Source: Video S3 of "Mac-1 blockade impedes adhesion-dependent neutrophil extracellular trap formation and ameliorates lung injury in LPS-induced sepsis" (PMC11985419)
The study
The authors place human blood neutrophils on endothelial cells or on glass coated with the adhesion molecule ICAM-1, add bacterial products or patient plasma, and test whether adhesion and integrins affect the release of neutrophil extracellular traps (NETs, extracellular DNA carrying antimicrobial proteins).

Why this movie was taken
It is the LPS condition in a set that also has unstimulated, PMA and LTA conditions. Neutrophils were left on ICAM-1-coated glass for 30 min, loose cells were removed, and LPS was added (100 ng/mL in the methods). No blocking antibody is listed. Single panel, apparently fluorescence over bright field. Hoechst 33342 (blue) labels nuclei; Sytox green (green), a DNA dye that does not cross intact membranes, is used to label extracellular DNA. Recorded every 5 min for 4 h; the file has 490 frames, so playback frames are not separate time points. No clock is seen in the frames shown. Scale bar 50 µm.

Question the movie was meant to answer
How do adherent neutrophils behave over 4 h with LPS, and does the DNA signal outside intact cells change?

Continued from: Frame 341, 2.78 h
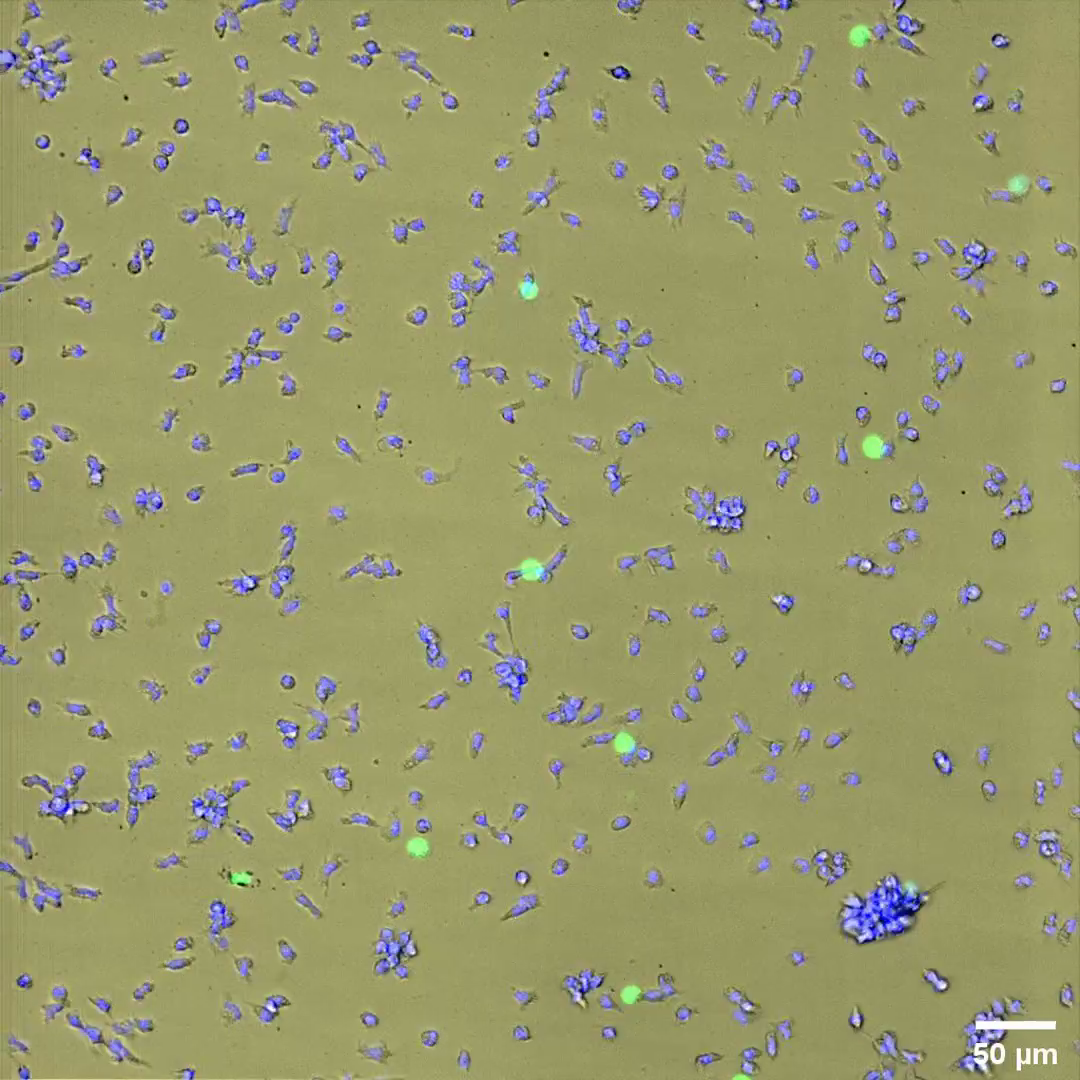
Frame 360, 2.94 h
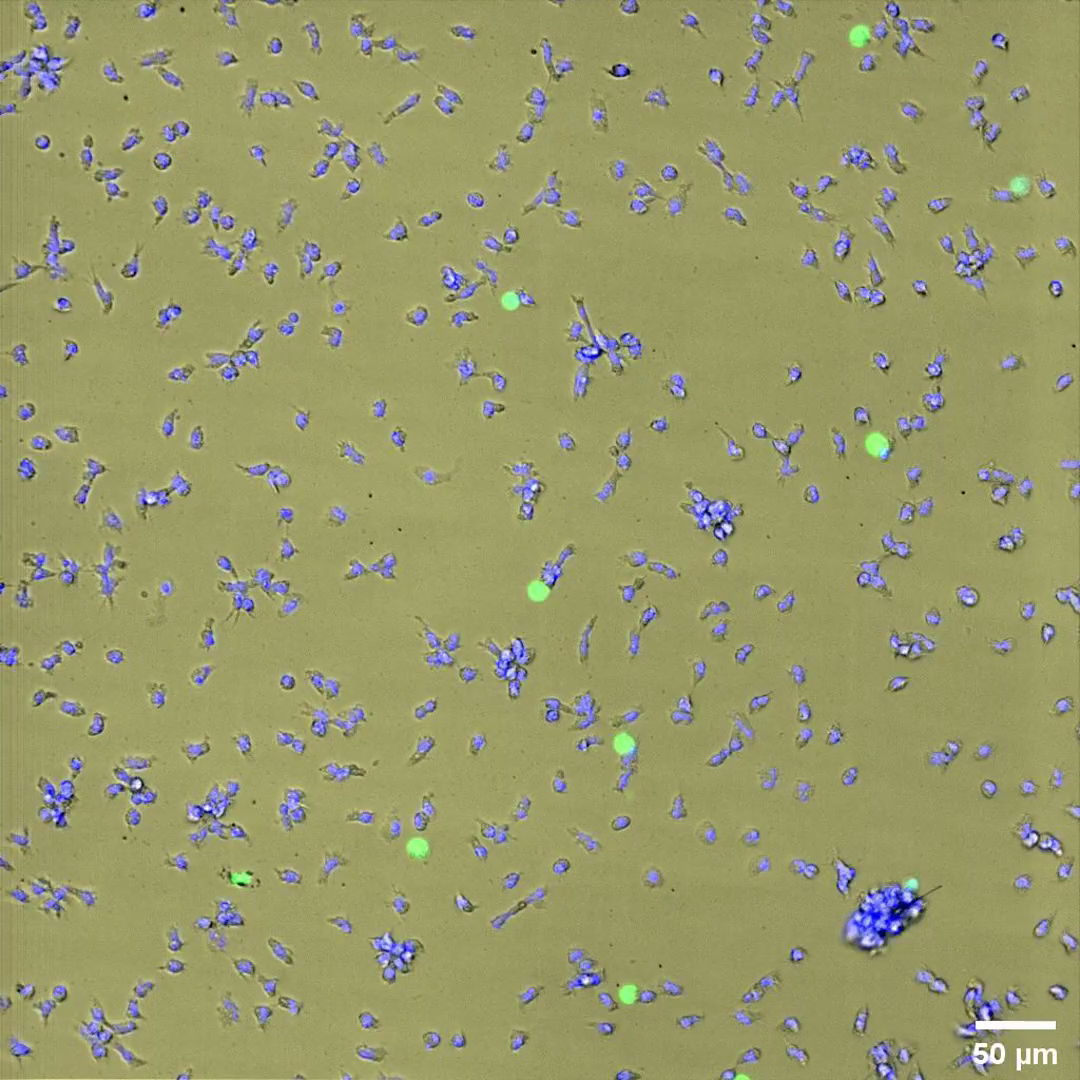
A neutrophil at the upper edge of the large aggregate has now probably lost its membrane barrier. The faint Sytox tint flagged last time has become a brighter, compact spot no wider than one cell, beside the long process, so dye is reaching DNA there. A dead cell carried in remains possible. The spot sits at the rim while the other members still exclude Sytox, so death has not visibly spread to neighbours. The mass drew into a tighter oblong, again without clear recruitment.

The tether to the knot below and left of centre is gone; the cell probably retracted into the knot, though the tether may have snapped. The rosette right of centre has rearranged but stayed together, while a small cluster near the Sytox-positive body to its upper right opened into a branched chain. The central dead body and the one above it each moved about 13 µm beside living cells. No strands or DNA cloud appear, so isolated cell death still fits better than visible NET release.

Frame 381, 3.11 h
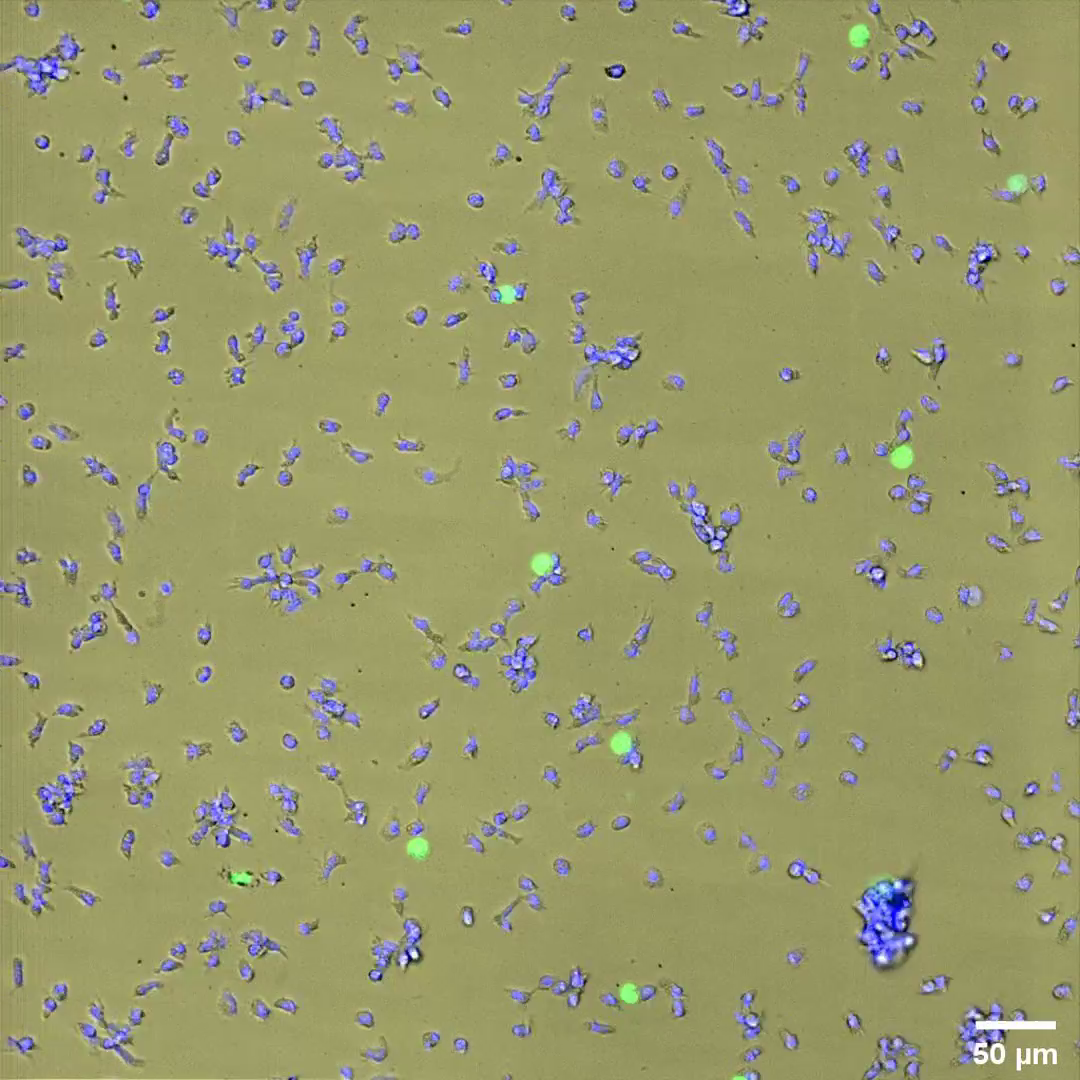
The large aggregate is turning as one cohesive body, and its permeable cell is going with it. The mass swung from a tilted oblong to an upright one of similar proportions, and its long process swung round too, probably as adhesions to the ICAM-1 shifted under actomyosin tension. A file of neighbours touched its upper left side partway through and was then gone, while the footprint rose by about a tenth, so a few may have joined. The Sytox spot at its rim has become a weaker, broader patch, about 16 µm across the top edge. A ruptured membrane is unlikely to have resealed; living neighbours have probably covered the dead cell or lifted it out of focus, although swelling DNA would also widen it. I see no strands.

Farther up the right side, a round cell has become a smooth, pale Hoechst disc against a living neighbour while still excluding Sytox. Its chromatin seems to be filling the cell before the membrane fails, as earlier dying cells showed, so it may be next.

The rosette right of centre opened into a chain, so its cohesion was temporary. The central dead body and the one to its upper right each moved about 17 µm beside living cells. There is still no visible NET release.

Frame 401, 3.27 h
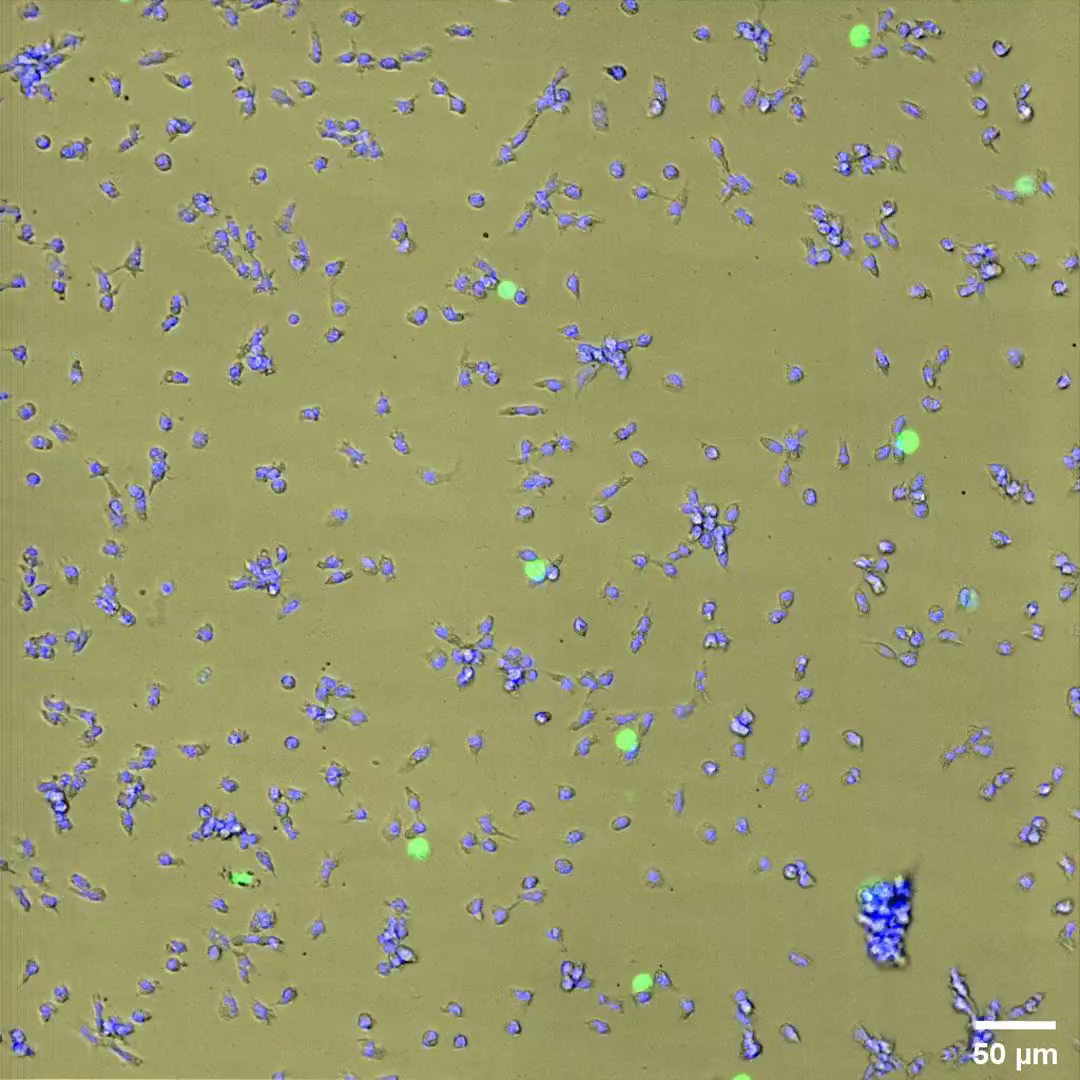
Chromatin is breaking out of its nuclear compartment in more neutrophils, before or as their membranes fail. A flat, spread cell near the top, slightly right of centre, abruptly lost its compact nucleus: within five minutes its Hoechst signal widened from about 6 to 10 µm and halved in strength, while Sytox stayed out. Nuclear-envelope failure before plasma-membrane failure is the likely reading, and the same order is reported for NETosis (PMC6138659). The neutrophil flagged on the right side follows it: its smooth, pale Hoechst disc has gained a weak, uneven Sytox tint. An isolated cell in the left half, slightly below mid-height, rounded up earlier and has now turned pale and speckled with a trace of Sytox, so it needs following. None has released spreading DNA.

The large aggregate has kept a similar size, and the patch of its permeable member has moved to the upper corner, still broad and weak, which fits a body partly covered by living neighbours.

Living groups keep cycling. The chain right of centre contracted into a knot, then loosened into a star; the rosette below and left of centre spread apart, and cells there regrouped into two neighbouring knots. Two dead bodies shifted about 10 µm beside living cells. There is still no visible NET release.

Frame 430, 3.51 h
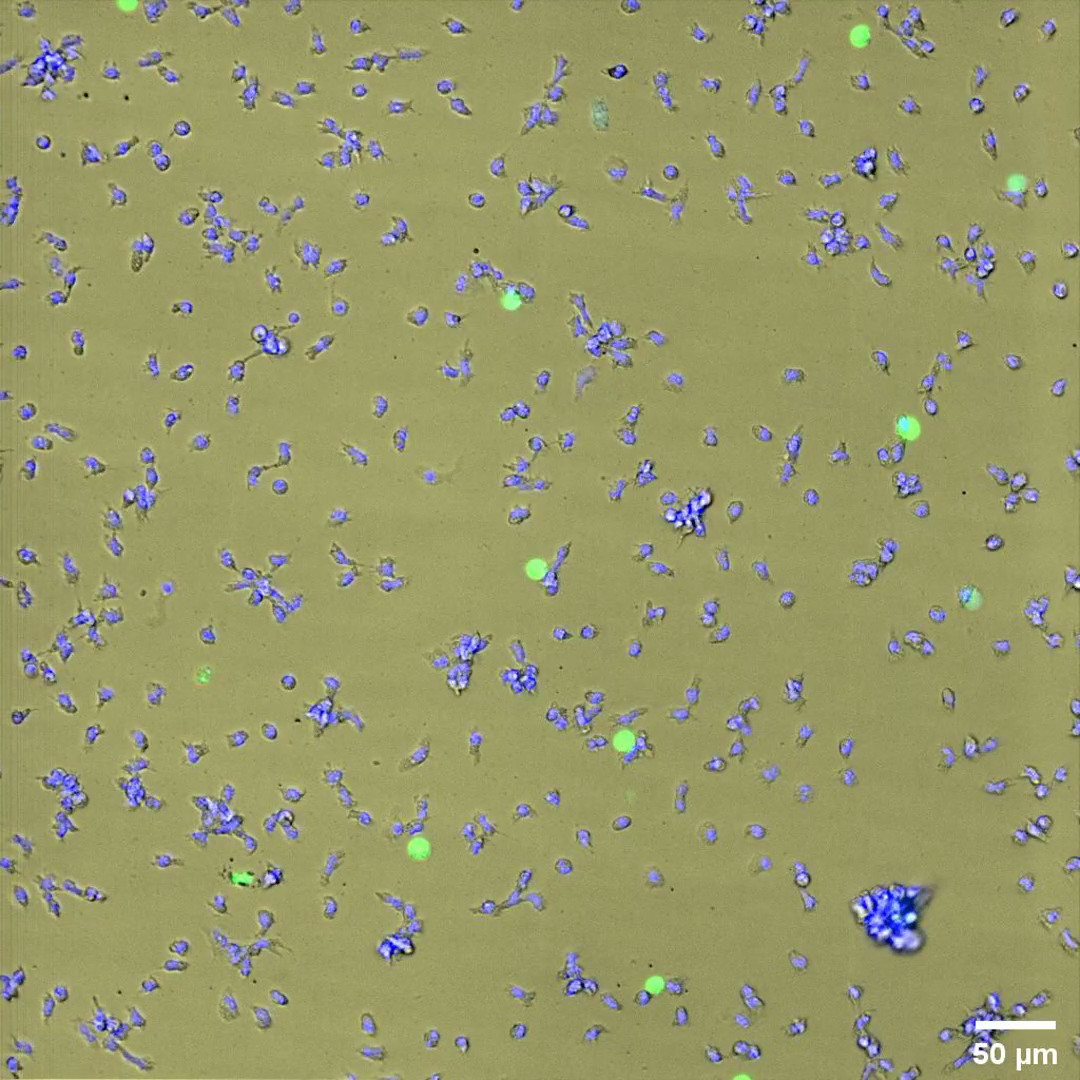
Membrane failure is slowly reaching more neutrophils, but still one cell at a time. The flat, spread cell near the top, slightly right of centre, whose chromatin had already spread, has gained a pale Sytox tint across most of its body, so dye entered about five to ten minutes after the nucleus came apart. The speckled cell in the left half is now clearly positive in separate small granules about 7 µm across in all, which suggests fragmented or clumped chromatin and fits late apoptosis better than smooth NET-type decondensation. The flagged right-side cell has brightened, confirming its loss of barrier. In all three, DNA stays within about one cell width, without strands. A bright body has also come into view at the top edge, far to the left; it may have been pushed in from outside the field, so I do not count it as a fresh death.

The large aggregate has changed from an upright oblong to a broad wedge. Its Sytox patch left the upper corner and now lies, dim and about 15 µm wide, among the nuclei roughly 20 µm away. Living members may have carried the dead cell inward, but a second dying cell is possible. Meanwhile, the star right of centre and a file near the upper right each contracted into a knot. There is still no visible NET release.

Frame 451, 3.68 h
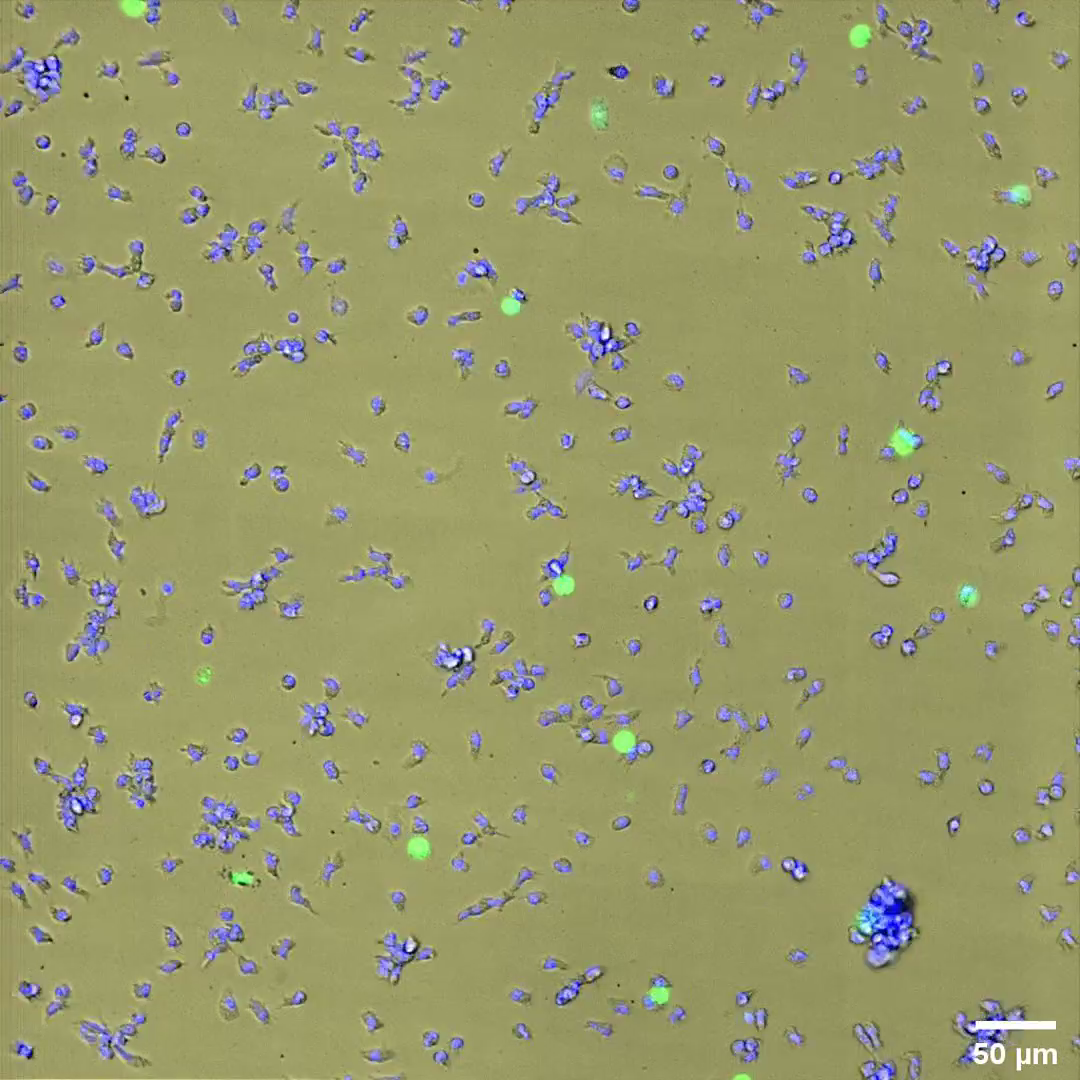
The large aggregate keeps churning, and its permeable neutrophil is apparently carried along. The mass went from a wedge to a tilted body and then an upright oblong, without clear recruitment. Its Sytox signal left the interior, appeared as a compact spot on the opposite rim, then weakened into an uneven patch there. One dead cell being moved and partly covered by contractile neighbours explains this best, although a second dying member is still possible.

The flat cell near the top is now more strongly and unevenly Sytox-positive, confirming lasting barrier loss, and the right-side cell has also brightened. The granular cell in the left half is unchanged. None has spread beyond about one cell width.

Living cells still release contacts: the knot right of centre, stable for several minutes, opened into a loose branched group. The central dead body shifted almost 20 µm as neighbours pressed against it. Another, to its upper right, looks irregular where a living cell overlaps it, probably not from DNA release. There is still no visible NET release.

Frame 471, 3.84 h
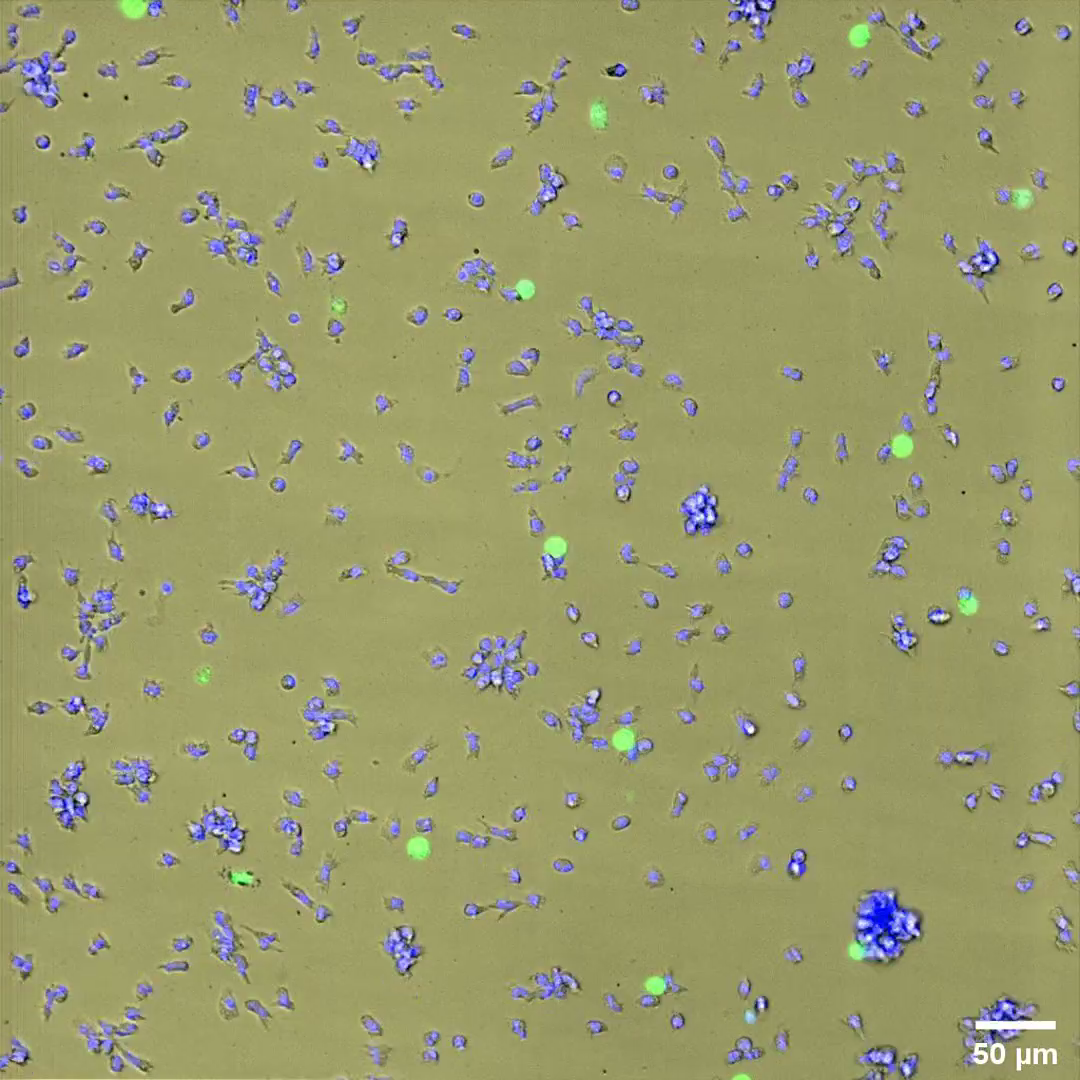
Two more neutrophils are losing their membrane barriers, by different routes. A flat cell in the upper left half, whose compact nucleus had just paled, has gained weak, speckled Sytox signal about 9 µm wide, resembling the granular cell lower down. Its chromatin came apart only minutes before dye entered; clumped chromatin in late apoptosis is plausible, but other lytic death also fits. A small body near the bottom, right of centre, is taking up Sytox while its Hoechst signal is still bright and compact and its cell outline barely visible, so there the membrane fails before the nucleus loosens, as in necrosis or late apoptosis.

The large aggregate rounded up and its Sytox patch became a compact, one-cell body protruding from the rim, then shifted about 20 µm along it. This supports a dead member being squeezed outward and carried by contractile neighbours, without its DNA spreading over them.

Living cells still assemble: the branched group right of centre contracted into a tight rosette, and the two clusters left of it apparently merged into one spread rosette. The central dead body moved over 20 µm among them. The irregular body on the right is round again, confirming overlap rather than DNA release. There is still no visible NET release.

